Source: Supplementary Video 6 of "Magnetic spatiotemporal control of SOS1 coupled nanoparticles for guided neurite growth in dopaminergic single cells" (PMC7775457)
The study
The authors make HaloTag fusion proteins that act on RAS signalling, meant to be captured inside cells by magnetic nanoparticles carrying the HaloTag ligand, and test whether a magnet can control where they are.

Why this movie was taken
It is the test with ligand-carrying nanoparticles; particles without ligand are the control in other videos. Living SH-SY5Y human neuroblastoma cells express HT-SOS1cat-Clover (the catalytic domain of the RAS activator SOS1, with HaloTag and green fluorescent Clover). Nanoparticles were microinjected into the cytoplasm. A fine magnetic tip is brought next to the cells (in place at 3 min 50 s), shifted slightly towards the bottom of the image (4 min 40 s) and later removed. Only Clover fluorescence is shown, in rainbow colours: blue low, yellow medium, red high (bar 0 to 10467). Widefield, 60x objective; single panel; printed clock 0 s to 6 min 40 s; scale bar 20 µm.

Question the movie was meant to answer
Does the distribution of the Clover-tagged protein within the cells change during the magnetic manipulation, and if so where and when?

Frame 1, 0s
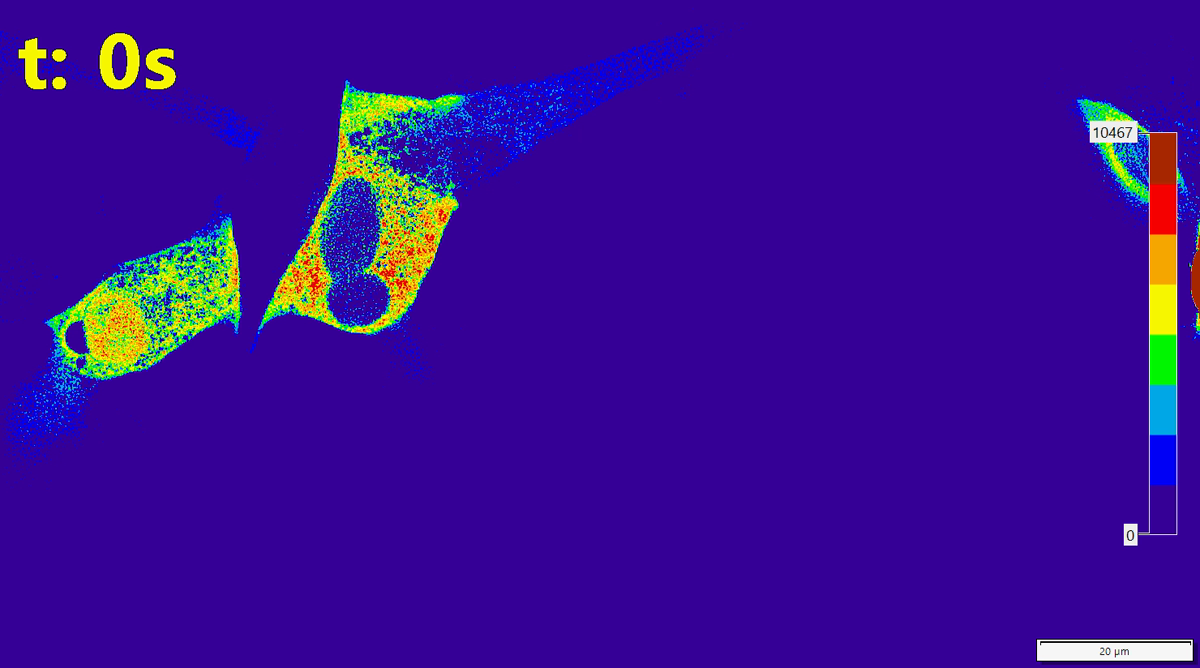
These neuroblastoma cells carry a controllable version of a RAS switch. SOS1's catalytic domain makes RAS release GDP so that GTP can load, and because RAS sits on membranes, SOS1 normally acts once it is recruited there. Here HaloTag can bond covalently to ligand on injected nanoparticles, so a magnet pulling the particles should drag captured SOS1cat with them. Clover reports where the protein is, not whether RAS is active. The particles are unseen here, but the paired particle recording of these cells shows them spread through the cytoplasm of both main cells.

Before the tip arrives, SOS1cat fills the cytoplasm of both cells. The larger cell has it nearly equally on its outer flank and its opposite side, and keeps it out of two rounded compartments, probably a lobed nucleus or a nucleus beside a vacuole, as expected for a fusion of roughly 120 kDa, too big to diffuse readily through nuclear pores. A mottled zone toward its long process is weaker, perhaps because organelles exclude the protein or the cell is thinner there. The neighbour already has a slightly brighter rim on the edge facing the larger cell, and a bright round body, probably its nucleus. Particles are excluded from that body, so a lasting hole in its envelope is unlikely; the fusion may have been enclosed at the last division. This is the baseline for any magnetic shift.

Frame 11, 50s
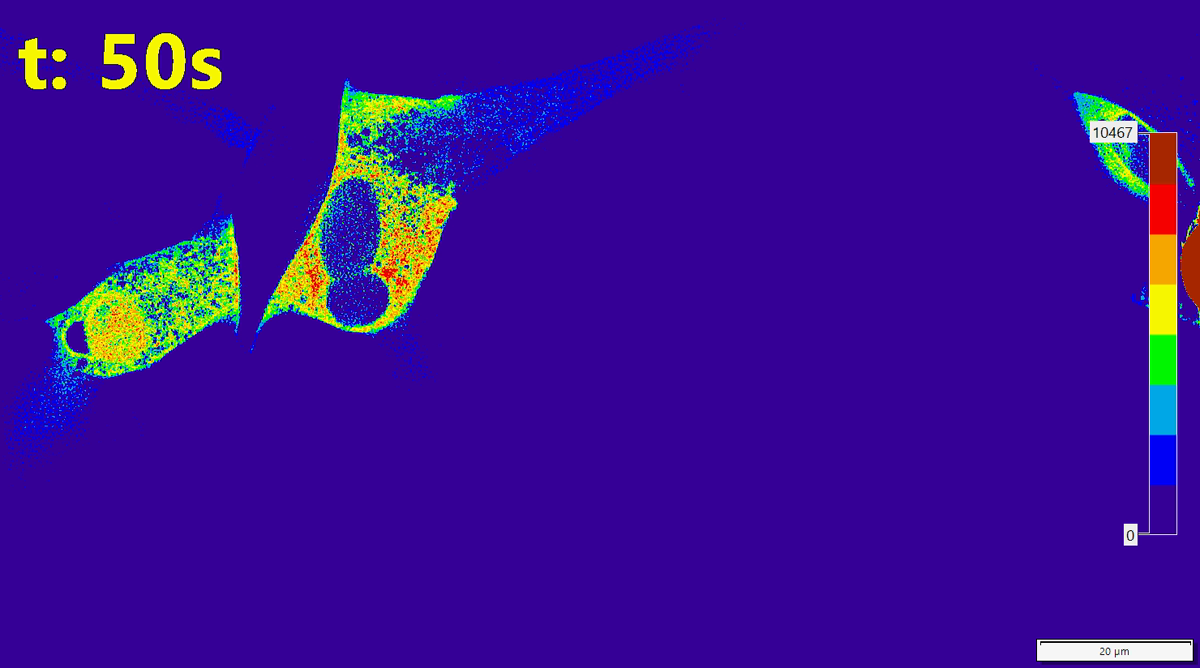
SOS1cat is almost steady in the two main cells, but by 50 s the magnet has entered the scene. Neither cell develops a cap, the larger cell's two compartments stay excluded, and the neighbour's probable nucleus stays bright. A freely diffusing protein this size would cross a cell in seconds to tens of seconds, so a stable pattern need not mean immobile molecules: individual fusions probably keep exchanging while cell thickness, organelles and the nuclear envelope maintain the overall pattern. The larger cell's outer flank keeps its signal while its opposite side loses about 6% and the neighbour's cytoplasm about 2%. That is too little to separate mild bleaching or focus change from a first trace of transport.

At the far side of the field, a very bright cell moves a micrometre or more inward between 40 and 50 s, and its neighbour's outline changes too. The main cells stay put, so this is local movement rather than stage drift. The paired particle recording shows the tip at the far side at 51 s, nearly 90 µm from the larger cell's flank, so the arriving tip probably nudges these cells. Particles in the larger cell begin to lean toward that flank at the same time.

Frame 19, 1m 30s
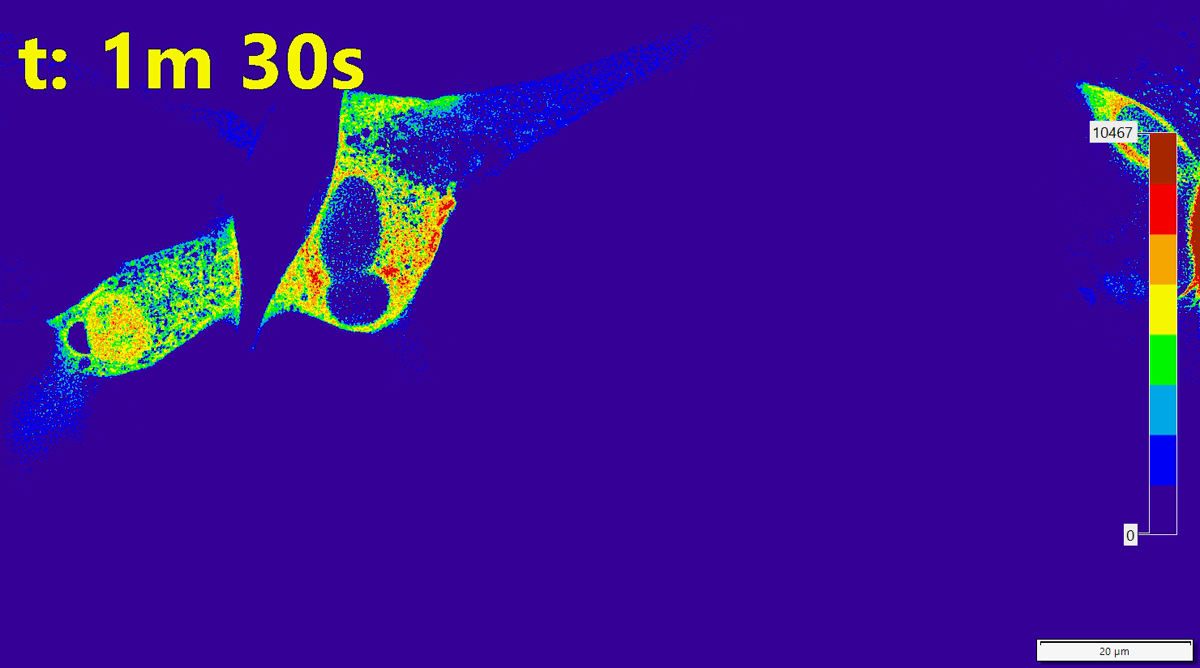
SOS1cat begins to gather along the larger cell's outer flank, its first response to the magnet. The flank's upper half gains about 7% by 1 min 30 s while the opposite side of the cell loses about 5%, so their ratio rises from 1.1 to 1.25. The bright patches there become more compact, though no sharp cap forms. The paired particle recording shows the tip jumping about 30 µm closer between 1 min and 1 min 10 s, to under 60 µm from this flank, and particles packing along the same edge. Captured SOS1cat moving with them is the simplest reading; local thickening of the edge could add to it. Most of the protein stays spread through the cytoplasm, so it is probably unbound, and the neighbour's Clover pattern does not shift although some of its particles collect along its facing edge.

At the far side, the very bright cell moves back outward by roughly a micrometre between 1 min and 1 min 10 s and shows fine edge extensions, and the neighbouring cell's cytoplasm brightens around its dark, probable nucleus. This coincides with the tip's jump, so mechanical disturbance and a change in the cell layer in focus are likelier than magnetic capture there.

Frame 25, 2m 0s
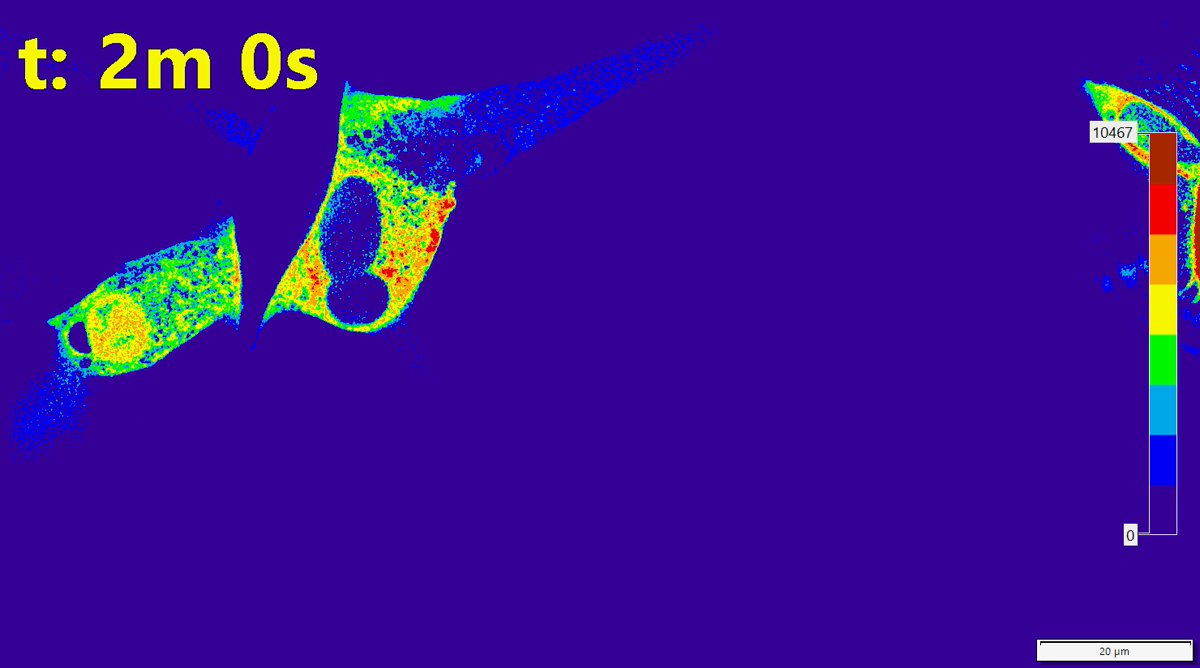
SOS1cat keeps accumulating on the magnet-facing flank of the larger cell while the tip holds its position. Bright patches beside the small rounded bump strengthen, and the upper flank now stands about 1.3 times above the opposite side of the cell, against near equality at 0 s. The paired particle recording shows a dense particle layer along the same stretch, still growing slowly. Captured protein held at the membrane by its particles explains both. Recruitment to membrane RAS or a ruffle could also raise edge signal, but neither predicts that the patches coincide with the packed particles.

The shift remains partial: the larger cell still excludes SOS1cat from both compartments and most of the signal stays in the cytoplasm. The neighbour's probable nucleus remains bright, and its particle-lined edge gains no Clover, perhaps because it holds fewer particles or they capture little protein. The far-side cells shift outward by under a micrometre, probably still settling after the tip's arrival.

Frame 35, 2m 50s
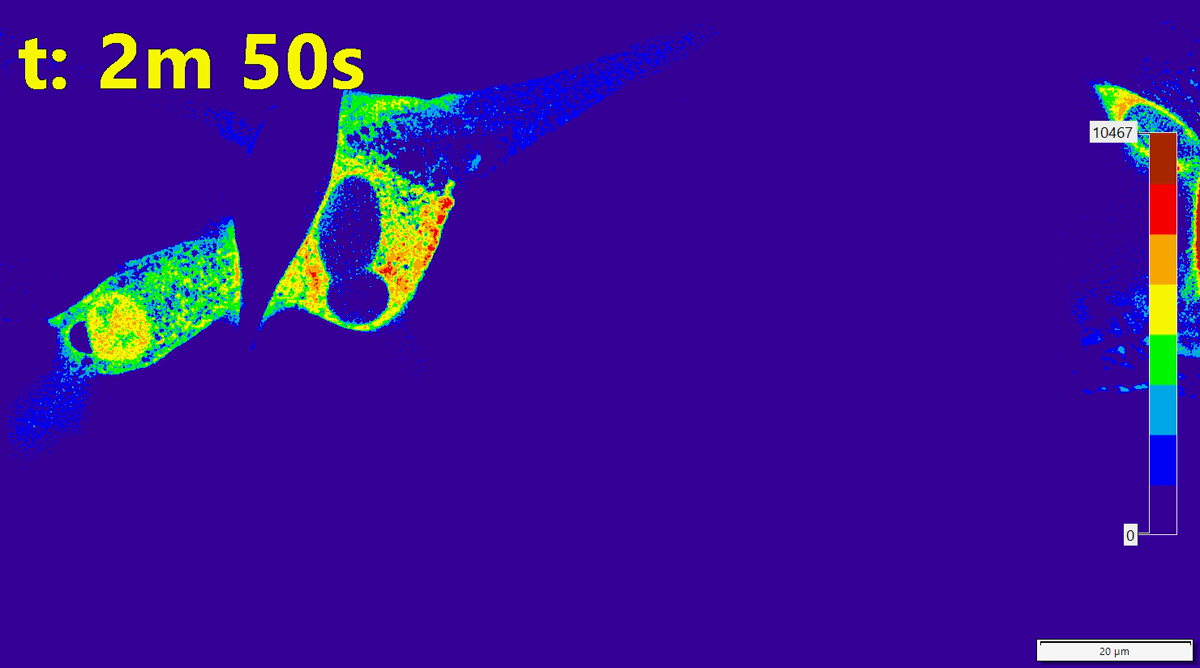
SOS1cat holds its tilt toward the magnet in the two-cell field's larger cell: the upper outer flank remains about 1.3 times brighter than the opposite side, and the patches neither spread nor grow much. The paired particle recording shows the particle layer there equally steady, so captured protein and particles seem near a balance between magnetic pull and the resisting membrane. Both compartments stay clear, most SOS1cat stays in the cytoplasm, and the neighbour keeps its bright probable nucleus without an added edge band.

The far-side cells are less settled: the upper one draws outward by about a micrometre, gradually. Between 2 min 20 s and 2 min 30 s a faint, streaked patch with a straight lower border appears beside them and persists. A cell would hardly spread a lamella that fast; the tip moves by about 13 µm in the same step, so this is probably fluorescence reflected from its shaft. A small bright body, probably a loose vesicle or debris, drifts several micrometres outside the cells and is gone by 2 min 40 s.

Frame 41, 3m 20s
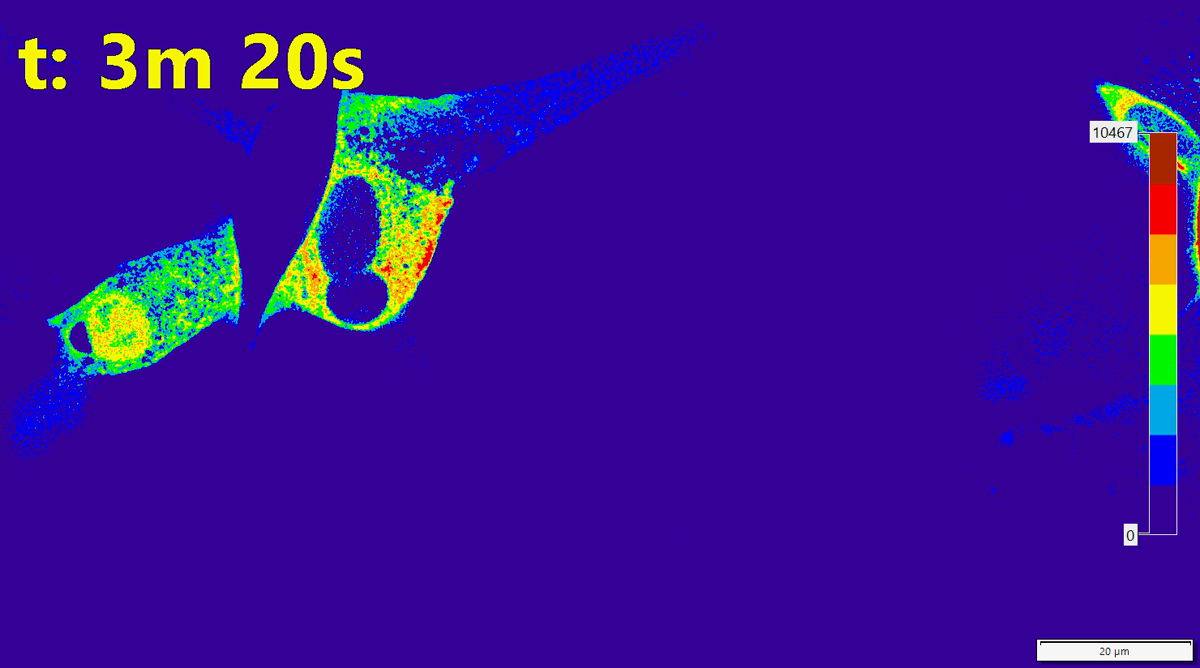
SOS1cat slides along the larger cell's outer flank as the magnet changes position. Signal fades near the upper corner and gathers lower down, so by 3 min 20 s the flank's lower half has gained about 6% and its upper half has lost about 5%, while the opposite side drops slightly. The paired particle recording shows the tip jumping about 30 µm between 3 min and 3 min 10 s, closer and toward the lower end of this cell, and particles following it down the same edge. A ruffle could brighten the edge, but would not be expected to track the particles. The captured pool therefore seems mobile along the membrane rather than stuck in one place. The compartments stay clear and the neighbour's probable nucleus stays bright.

The far-side streaked patch is replaced between 3 min and 3 min 10 s by a fainter, oblique pattern reaching over ten micrometres farther toward the main cells. By 3 min 20 s its features have shifted together by a few micrometres. A lamella would not jump and then move as a rigid unit like this, so the signal is fluorescence scattered from the moving tip, not cytoplasmic SOS1cat.

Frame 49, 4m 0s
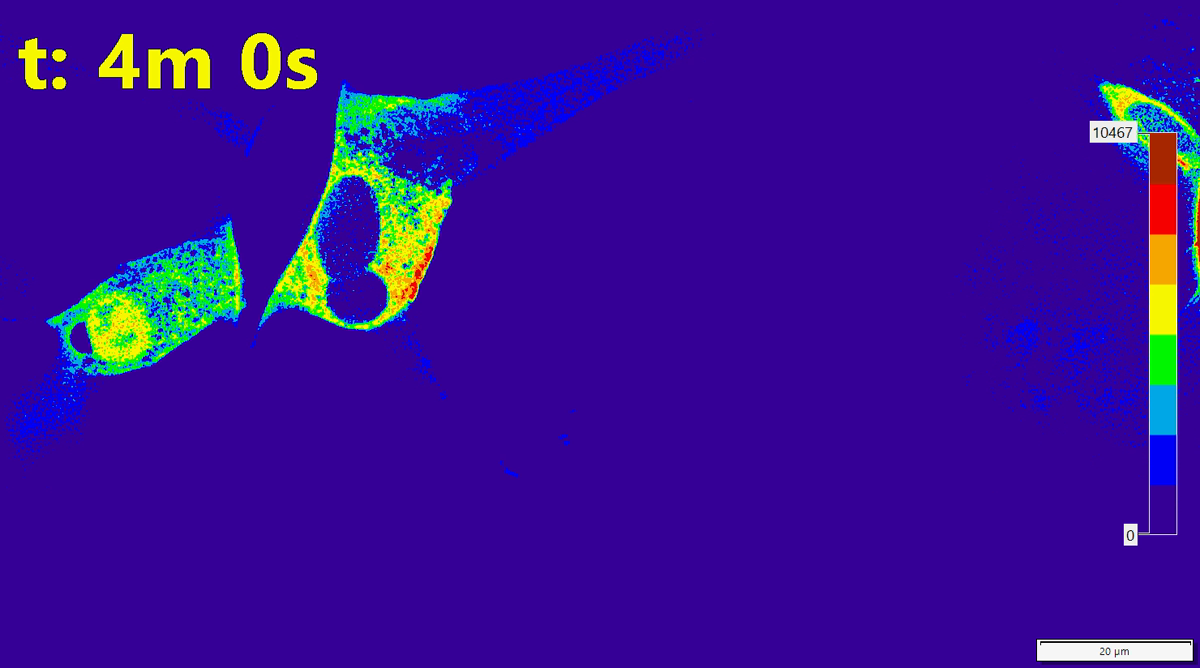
SOS1cat-Clover concentrates most strongly at the lower end of the larger cell's outer flank as the magnet comes closest. From 3 min 50 s a narrow edge band beside the lower compartment is about 1.45 times brighter than the opposite side of the cell, while the upper flank fades. The paired particle recording shows the same downward shift of particles and the tip stepping to about 13 µm from the cell's lower process. The opposite side has now lost roughly a quarter of its initial signal, about twice the loss in the neighbour's cytoplasm, which suggests real depletion on top of bleaching. The bulk still stays put, probably unbound.

A thin process below this cell, already faintly present at the start, becomes much clearer by 3 min 50 s, and a first faint spot marks its end, roughly 9 µm from the body. Particles enter the process and reach its end in the same interval, so it is probably filling with captured protein rather than growing. The separate specks beyond it at 4 min lie at the tip and are probably reflections from it. The neighbour's cytoplasm and probable nucleus barely change, apart from slow dimming.

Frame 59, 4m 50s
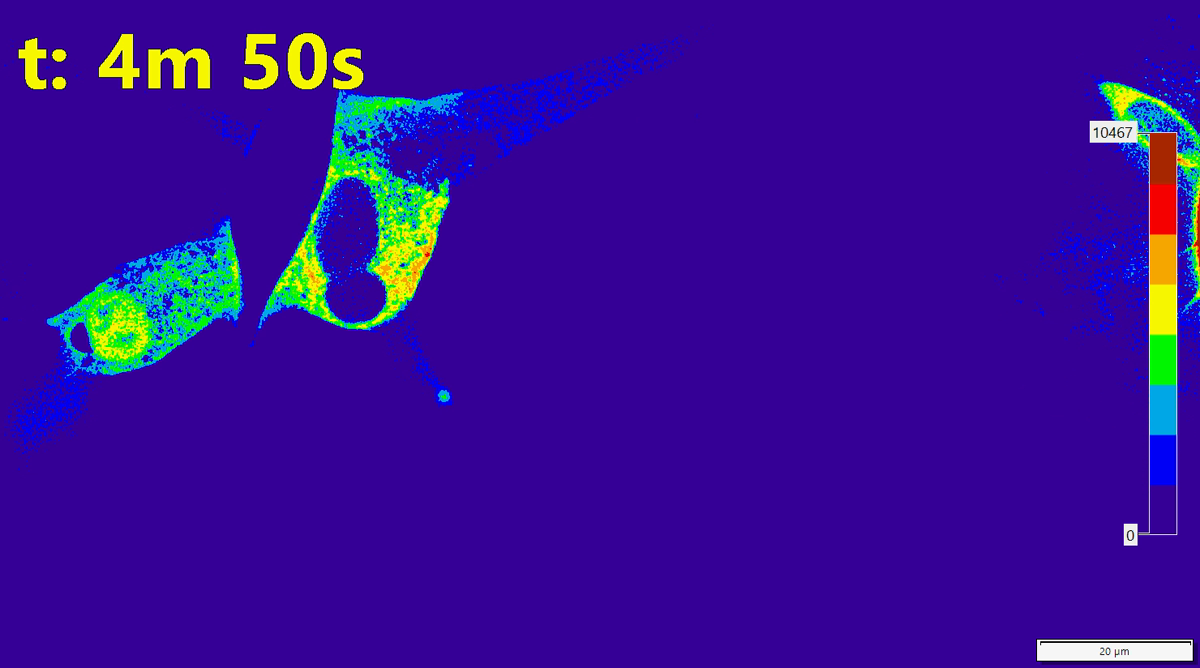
SOS1cat-Clover gathers at one discrete site: the end of the thin process below the larger cell, about 9 µm from its body. The faint spot already there at 4 min becomes compact by 4 min 20 s and brightens about threefold by 4 min 40 s, staying in place at 4 min 50 s. The paired particle recording shows particles piling up in the same spot with the same time course, so particles carrying captured SOS1cat have probably been drawn down the process until its closed end stopped them. A swelling end could add signal, but the particle pile makes that a poorer explanation on its own. The spot grows while the tip lies beyond the process end, some 25 to 30 µm away; the tip's main downward step came between 4 min and 4 min 10 s in that recording, and between 4 min 40 s and 4 min 50 s it moves back up, level with the cell.

The flank band weakens and breaks up as the tip moves off, but its lower half still exceeds the opposite side by more than a third, so the captured pool has not dispersed. Both cells dim slightly, including the neighbour's probable nucleus, which suggests bleaching with slight defocus rather than export. Most SOS1cat stays in the cytoplasm.

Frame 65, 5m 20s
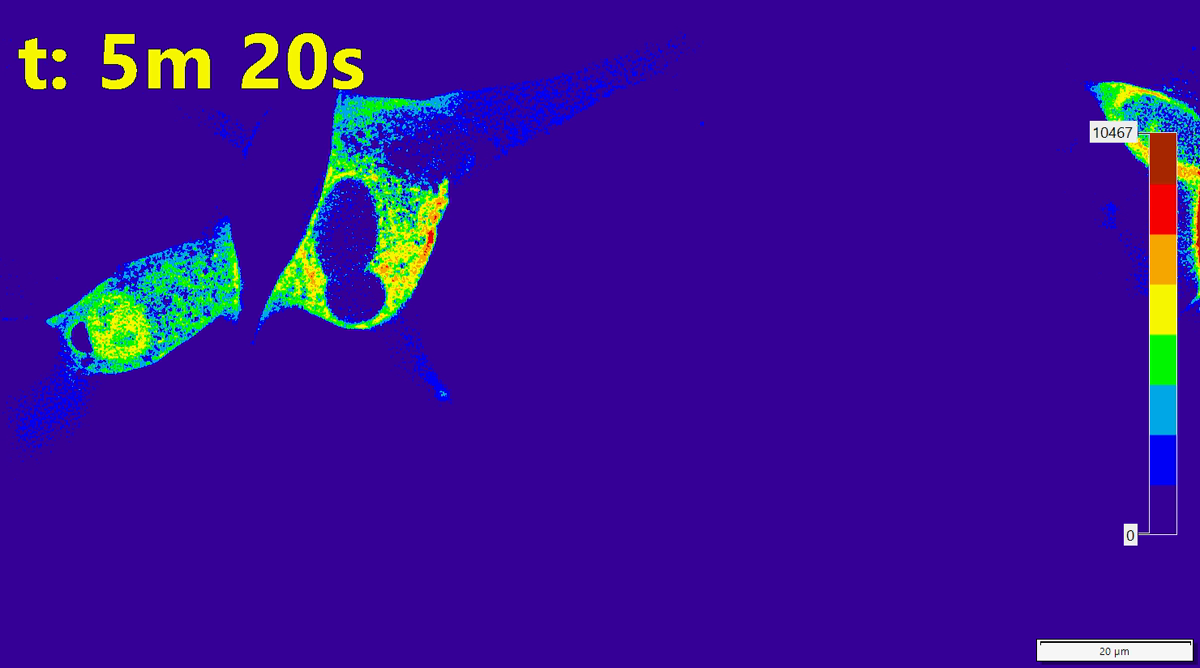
SOS1cat-Clover moves back up the larger cell's outer flank as the magnet does. From 5 min the upper flank brightens by 12 to 17% while the lower flank fades by 5 min 20 s and the opposite side barely changes, so the upper band stands over 1.4 times above the opposite side. The paired particle recording shows the tip far above its earlier position from 5 min and particles returning to the same upper edge. A ruffle would have to follow the magnet up and down the cell to explain this, so reversible dragging of a captured pool is much likelier.

The compact spot at the end of the thin process shrinks with the pull gone from that side, but does not vanish: about 60% of its peak signal remains at 5 min 20 s, and the process behind it is fuller than before. Particles in the spot fall by a similar fraction while those in the process rise, as if part of the trapped pool spreads back along it. By 5 min 20 s the tip is about 15 µm farther away. Most SOS1cat remains cytoplasmic in both cells.

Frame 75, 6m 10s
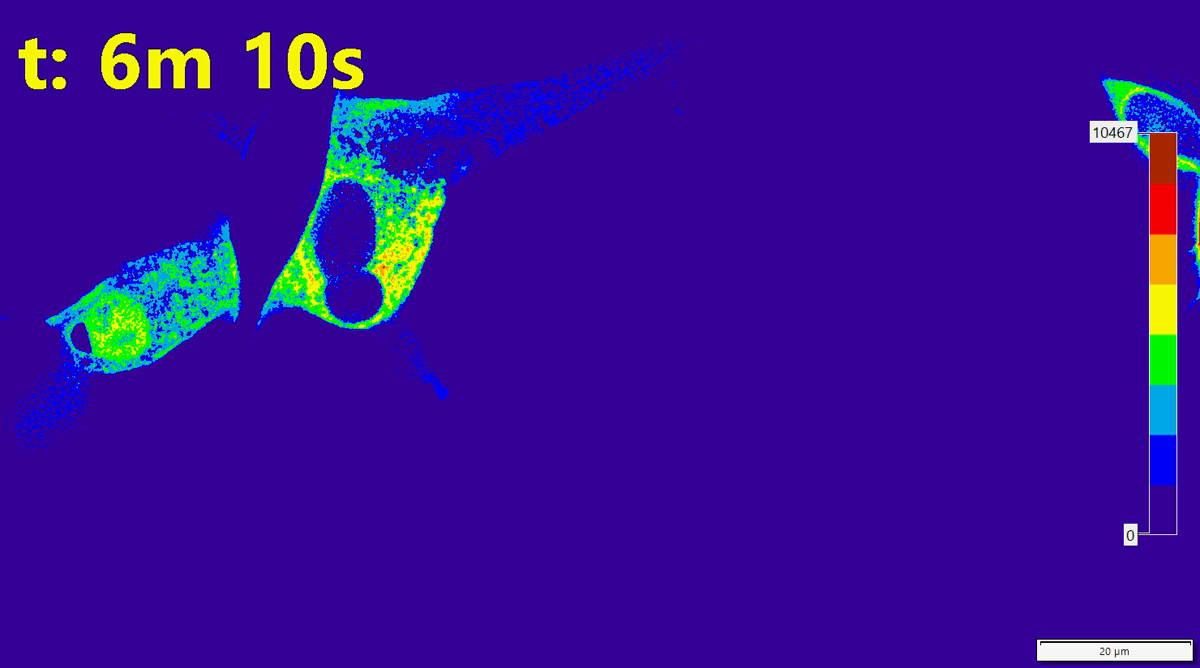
SOS1cat-Clover relaxes from the larger cell's magnet-facing flank as soon as the magnet leaves. The edge band loses its brightest part by 5 min 30 s, and by 5 min 40 s the cytoplasm just inside it has brightened while the edge has dimmed; the band does not return. The tip is gone from the paired particle recording at 5 min 31 s, in the same step as the far-side scatter, and particles spread inward from the same edge. Captured SOS1cat freed from the pull and carried inward with its particles explains this timing. The return is only partial: the flank region stays about a quarter brighter than the opposite side at 6 min 10 s, and it also keeps most of the particles.

The spot at the end of the thin process fades a little further while the process remains, so some protein and particles linger there. The far-side cells dim and shift outward by roughly a micrometre as the tip leaves, probably mechanical release. The neighbour's particles also leave its facing edge, yet its Clover forms and loses no matching band, so its particles respond to the magnet but hold little visible SOS1cat.

